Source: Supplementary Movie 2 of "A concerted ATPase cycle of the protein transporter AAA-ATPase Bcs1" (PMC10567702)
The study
Bcs1 is a membrane AAA-ATPase built from seven identical subunits that moves a folded protein across the inner mitochondrial membrane. The authors use high-speed atomic force microscopy (HS-AFM) to image purified mBcs1, made in Pichia yeast and reconstituted into soy lipid membranes on mica, with different nucleotides.

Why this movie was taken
It is the nucleotide-free (apo) condition, in imaging buffer at ambient temperature, viewed from the matrix side, where the large C-terminal domains protrude. It is a reference for the ADP, ATPγS and ATP movies. There is no fluorescent label: colour shows height, with brighter meaning higher. Single panel; the scanned area is about 60 nm wide (300 pixels), 1 frame per second, clock at top left running from 1 to 152 s, scale bar 10 nm. The movies were aligned after recording, so the scanned square can shift on the black background.

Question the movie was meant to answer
What does the matrix face of Bcs1 look like without nucleotide, and does its shape or height change over time?

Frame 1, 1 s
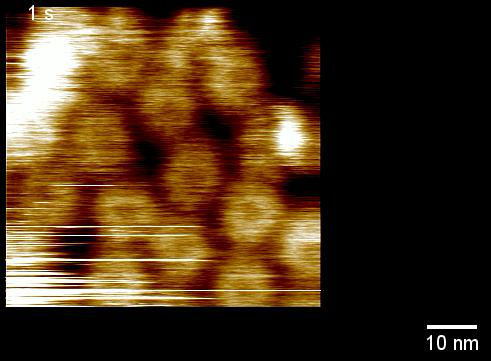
Bcs1 is a ring of seven identical subunits in the inner mitochondrial membrane. Each has an N-terminal transmembrane helix, a Bcs1-specific domain and a C-terminal AAA ATPase domain on the matrix side. From other work, its substrate is the Rieske iron-sulfur protein, which folds and receives its cluster in the matrix before Bcs1 passes its folded domain across to join complex III. Structures show a large matrix-facing cavity in the apo and ADP states that contracts with ATP, suggesting an airlock-like cycle that moves the cargo without opening a leak. Here there is neither nucleotide nor substrate, so the movie tests whether the matrix face stays in one shape or changes on its own over seconds.

At 1 s the heptamers sit crowded in the lipid membrane as round protrusions about 10–12 nm across, many nearly touching, with lower gaps between them. The clearest one, right of and below the centre, is a raised rim around a shallow central dip, as expected for AAA domains surrounding an open cavity. Others look like filled discs, probably because the tip resolves them less well, and individual subunits are not distinguishable. The much taller masses at the edges are probably aggregated or loosely attached protein, and streaking near the lower left limits shape readings there. One frame cannot show dynamics.

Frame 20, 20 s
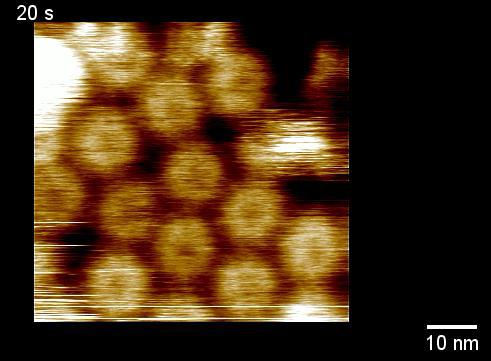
Without nucleotide, the Bcs1 heptamers hold their shape and their places over these 19 s. Each one I can follow keeps the same neighbours and remains a round protrusion about 12 nm across, with no sustained contraction or collapse of the matrix face. That fits an apo ring resting in one open conformation, with no ATP binding to pull the AAA domains together. Close packing probably also blocks lateral diffusion in the lipid.

Several heptamers that looked like filled discs now show a rim and shallow central dip, including the one below the centre and the one near the bottom left. This supports the earlier view that they were poorly resolved rather than closed. The dips sharpen and fade between scans, and small height differences vary similarly, so neither shows gating. One heptamer left of centre remains indistinct.

The tall material by the right edge changes from a compact lump to a streaked, elongated mass, so it is probably loosely held protein moving or being pushed by the tip.

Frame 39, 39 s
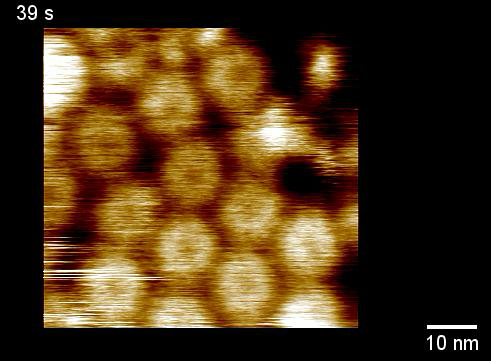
Without nucleotide, most Bcs1 heptamers keep the same open-ring form and neighbours, still with no contraction. The ring below centre now has an especially clear rim and dip, and the indistinct heptamer left of centre becomes a rounder protrusion with a faint dip, so it too was probably poorly resolved. The lower heptamers look taller while some upper ones look lower; because whole groups shift together, a change in image levelling is likelier than coordinated movement. Something tall and mobile crosses the lower-left corner around 26–29 s, and the heptamer beneath reappears in place, apparently intact.

The exception is near the upper edge. A round protrusion becomes a low, irregular patch by about 33 s and stays so, and a wedge-shaped protrusion beside it, never a clear ring, shrinks to a small knob. A neighbour scanned at nearly the same level stays round, which argues against a simple tracking failure, although both lie where the scan begins and the wedge is cut by its border. They may be disturbed by the tip or poorly anchored; a nucleotide-like conformational change would not be expected to fragment the outline.

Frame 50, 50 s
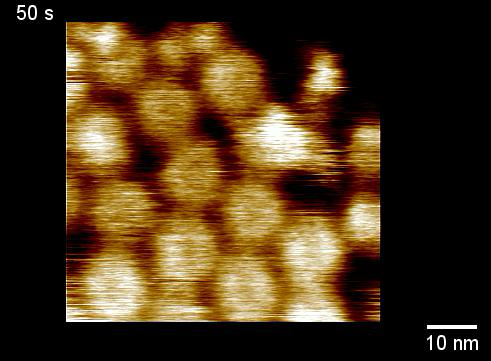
One Bcs1 heptamer now departs from the resting form. The ring at the upper left, next to the tall edge mass, is broad and low until about 43 s. At 44 s it is already narrower and taller, going from roughly 12 to 10 nm across within a scan or two, and its centre fills in until it is tallest at 50 s. Its neighbours keep their size and height, so neither image levelling nor a blunted tip explains it easily.

This does not look like the ATP-driven change. In the companion ATP recording of the same face, a ring that switches drops to a lower, flat disc, whereas this one rises and domes over. An inward movement of the AAA domains without ATP cannot be excluded, but material from the adjacent mass settling on the ring, a tilt or tip disturbance would each more simply give extra height at the centre. This is one molecule, not a cycle.

The other heptamers I can follow remain round and in place, their dips still fading in and out. One of the two low, irregular patches near the upper edge looks rounder at 50 s, so it was probably disturbed reversibly or poorly tracked rather than lastingly damaged.

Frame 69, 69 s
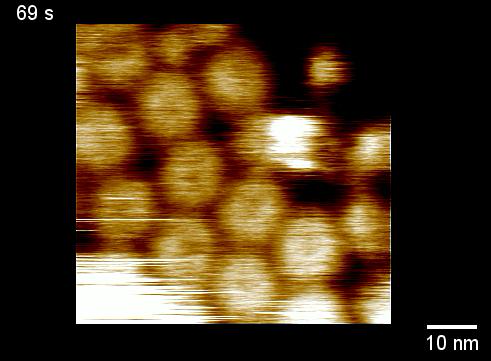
The heptamer that narrowed at 44–50 s returns towards the resting form. Its centre stays tall to 53 s and then sinks, and by 58 s it is broad and low. It looks taller again at 60–61 s, then stays broad to 69 s, although part of its rim now lies beyond the scanned area, so its width is less certain. A recoverable excursion of roughly ten seconds makes permanent damage unlikely. Loose material sitting on the ring and then leaving would explain the added height and its brief return better than an inward movement of the AAA domains, and such material is active elsewhere. One event cannot establish a nucleotide-free cycle.

The heptamer near the upper edge that had become a low patch is now round for part of the time, with a faint dip at 60 s, so it was not broken up.

Something tall and streaky covers the lower-left heptamer from about 56 s, thins at 66 s and covers it again at 69 s. The mass right of centre sinks, then reappears as a compact lump beside a lower, rounder protrusion, probably loosely held protein over or next to a heptamer.

The other clear heptamers keep their places and open-ring form, with dips most visible around 53 and 66 s.

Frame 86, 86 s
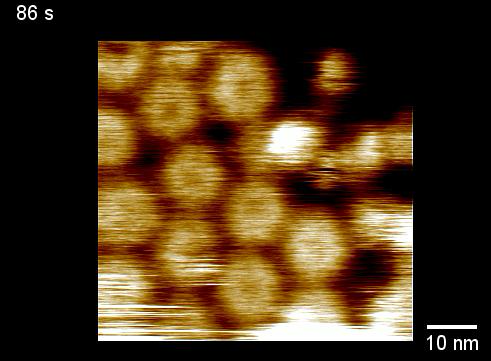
Without nucleotide, the Bcs1 heptamers again hold their open-ring form and places. The central dips show in several rings at once at 83 and 85 s, including the central ring and the one beside the upper-right gap, while outer widths stay near 11–12 nm. No ring I can follow repeats the earlier narrowing, so that excursion remains a single case, and the dips' coming and going still reads as tip resolution rather than gating.

What moves is the material around the lattice. The tall cover at lower left is still thick at 82 s, thins within two scans, and at 85 s the heptamer beneath shows as a round ring, still seated in the membrane, with only streaks across it at 86 s. Tall material also builds along the right edge from 75 to 83 s, then shifts to cover a small protrusion there. At roughly 7 nm across its short side, that protrusion is narrower than a heptamer and changes outline between scans, so it may be a poorly anchored or incomplete assembly. The packed rings beside it are unaffected.

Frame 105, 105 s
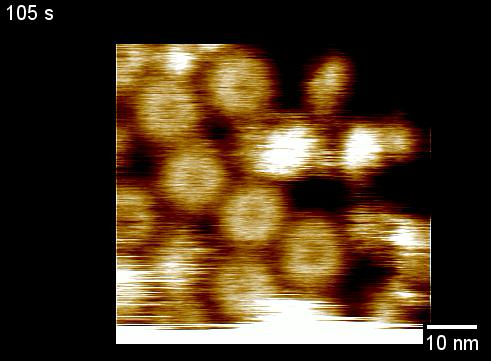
Without nucleotide, the packed Bcs1 rings still rest open. The ring beside the right-hand gap stays about 12 nm wide as its central dip becomes especially clear at 105 s, and its upper-left neighbour also shows a dip. Neither narrows, so there is still no second contraction.

The changes are at the less ordered sites. The isolated protrusion in the upper-right gap keeps changing outline, from about 7 by 6 nm at 94 s to a tilted oval of about 11 by 6 nm at 102 s, as it has on and off before. It is too narrow for an upright heptamer and has no close neighbours, so it may be a partial or tilted assembly rocking on the membrane, perhaps under tip force. Its contrast with the crowded rings suggests that packing steadies Bcs1.

Right of centre, the tall lump broadens and a second grows beside it from about 95 s, probably loose protein redistributing or collecting. The lower-left heptamers are round at 92 s, supporting their survival under the earlier cover, but streaks obscure them again by 105 s, so their present shape cannot be judged.

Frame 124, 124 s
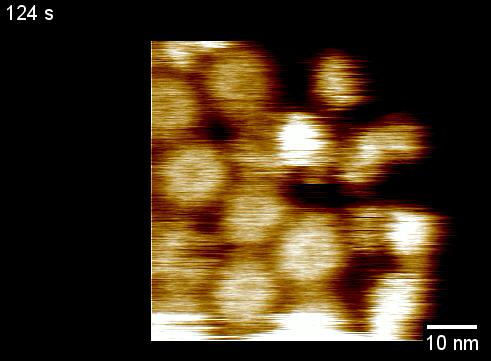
Without nucleotide, the packed Bcs1 heptamers still rest as open rings about 11–12 nm wide. The ring below centre, beside the gap, shows its dip on and off throughout, clearly at 111, 117 and 122–123 s. In two separate scans it looks flattened: it is about 9 nm from top to bottom at 121 s, with an uneven height, and about 10 nm at 124 s, while its width along the scan lines barely changes. In between it is nearly round. Other rings have shown similar one-scan shortening, so a brief tip or tracking disturbance across a few scan lines fits better than any movement of its AAA domains, and a drawing-in of all seven should narrow it evenly and for longer than one scan.

The lower-left heptamer left of this ring is round at 109 and 111 s, then turns irregular under tall streaks at 119–122 s, and by 124 s is a low, ill-defined patch although the streaks over it have gone. Cover alone no longer explains its poor outline; it may be unstable or tip-damaged. In other work, mouse Bcs1 without nucleotide has unevenly spaced AAA domains and weaker contacts between subunits (PMC11143374), which could make some rings easier to disturb.

The second tall lump sinks to a bent, lower ridge, probably as loose protein leaves or spreads. The isolated protrusion becomes rounder again, which fits rocking.

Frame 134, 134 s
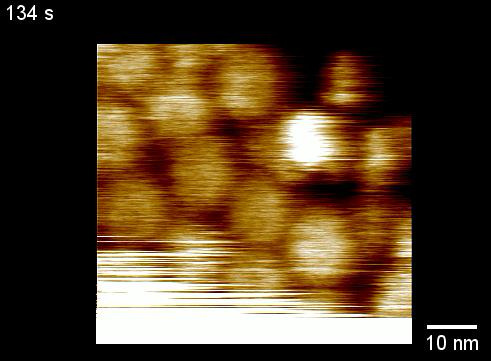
Most Bcs1 heptamers still rest open and in place without nucleotide, and the ring that looked flattened in single scans at 121 and 124 s is round with a dip at 126 s, as expected for a passing tip disturbance. As the scanned square moves, the heptamers at the left that had slid out of view return. They are the same molecules followed earlier, at the same lattice sites, round and close to 12 nm wide where they can be seen whole, so they have kept the resting form meanwhile. They include the one that had narrowed at 44–50 s, whose visible part is no taller than its neighbours. Their fainter relief at 134 s is probably height levelling thrown off by tall material.

The lower-left heptamer stays ill-defined until tall material appears there at 131 s. A rounded protrusion shows at its site at 132 s, so it may still be seated, which weakens my suggestion of damage. By 134 s streaks cover that site and blur the heptamer beside it, probably from loose protein dragged by the tip.

The bent ridge first rises, then looks low at 133–134 s, when the scan border cuts part of it away, while the isolated protrusion again varies in height and outline, as expected for weakly anchored protein.

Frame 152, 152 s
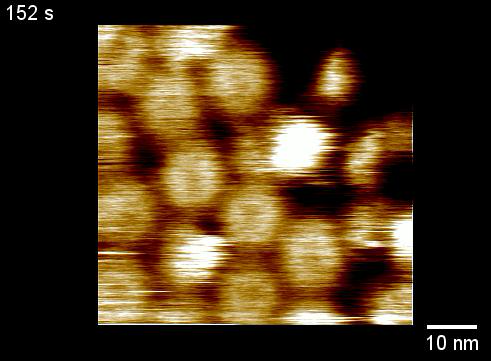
Without nucleotide, the packed Bcs1 heptamers end the movie in the open-ring form they started in, about 11–12 nm wide and beside the same neighbours. Once the streaking clears after 140 s, round heptamers reappear along the lower edge, so the tall material passed over them without displacing or visibly damaging them. The heptamer near the upper edge that was a low, irregular patch at 33–44 s is a clear ring with a dip at 148–149 s, so that disturbance was reversible.

One lower-left lattice site keeps changing while its neighbours stay round. It is tall at 140 s, lower at 143–144 s, irregular at 146 s, then tall from 147 s to the end, with an apparent width that swings between about 7 and 12 nm from scan to scan. This resembles the earlier excursion in being tall and filled, and neither looks like the lower, flat disc of the companion ATP recording. Probably an unstable heptamer or loosely bound protein sits there; apo rings hold their AAA domains together more weakly (PMC11143374), and the irregular outline argues against a concerted AAA movement.

The isolated protrusion remains a narrow oval that changes tilt, and small protein at the right edge varies in outline, as expected for poorly anchored or partial assemblies. Overall, the apo matrix face looks stable over 152 s, with no sustained contraction, though motions faster than 1 s could be missed.

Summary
Bcs1 moves the folded Rieske protein across the inner mitochondrial membrane. Structures from other work show a seven-subunit ring whose matrix cavity is open in the apo state and contracts with ATP. Here, without nucleotide or substrate, the packed heptamers stay as round protrusions about 11–12 nm wide beside the same neighbours from 1 to 152 s. Shallow central dips show in several (39, 83–85, 105, 148–149 s) but fade between scans, probably because of tip resolution.

Departures are local. One upper-left ring becomes narrower and taller at 44 s, stays filled to 53 s and is broad and low at 58 s. A heptamer near the upper edge turns into a low patch by 33 s, is rounder from 50 s and is a clear ring at 148–149 s. One ring looks flattened only in single scans (121 and 124 s). A lower-left site, a clear ring at 39 s, is ill-defined at 124 s and tall and variable from 140 s. Loose protein and poorly anchored assemblies change more than the packed rings.

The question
The movie answers this partly. Without nucleotide, the matrix face looks like a round rim about 11–12 nm wide around a shallow dip. Overall shape is stable: most packed rings keep their width and show no open–contracted cycle. The companion ATP recording shows what a real switch looks like: a tall ring drops to a low, flat disc within a scan. No packed ring followed clearly here does that. The exceptions here rise instead, which loose material could explain.

Height is less certain, because levelling shifts whole groups of rings (39, 134 s) and no height scale is shown. The dip's true depth and motions faster than 1 s are not resolved, and individual subunits are not distinct in these single scans.

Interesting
First, the ring that narrowed from about 12 to 10 nm at 44–53 s also grew taller and lost its dip. ATP lowers the ring, so this is probably not the ATP-type contraction; I think material on the ring or a tilt is likelier, with moderate confidence, because it happened once, beside a tall mass. Many apo rings could be tracked for paired width and height changes at several tip forces, after removing residual nucleotide with apyrase.

Second, the isolated protrusion in the upper-right gap is about 7 nm wide on its short side and changes tilt and outline, while crowded rings stay still. Packing may steady Bcs1, or this may be a partial assembly. I am confident that it varies, but not why. Imaging at lower protein density, with native mass spectrometry to count subunits, would help separate these.

Third, the lower-left site changes from a ring to an irregular patch to a tall protrusion while its neighbours stay round. Apo mouse Bcs1 has uneven gaps and weaker contacts between its AAA domains (PMC11143374), so this could be a ring loosening without nucleotide; bound loose protein could look the same. Confidence is low to moderate. Washing the sample, lowering tip force, adding ADP to stabilise the ring and comparing crosslinked heptamers would test it.

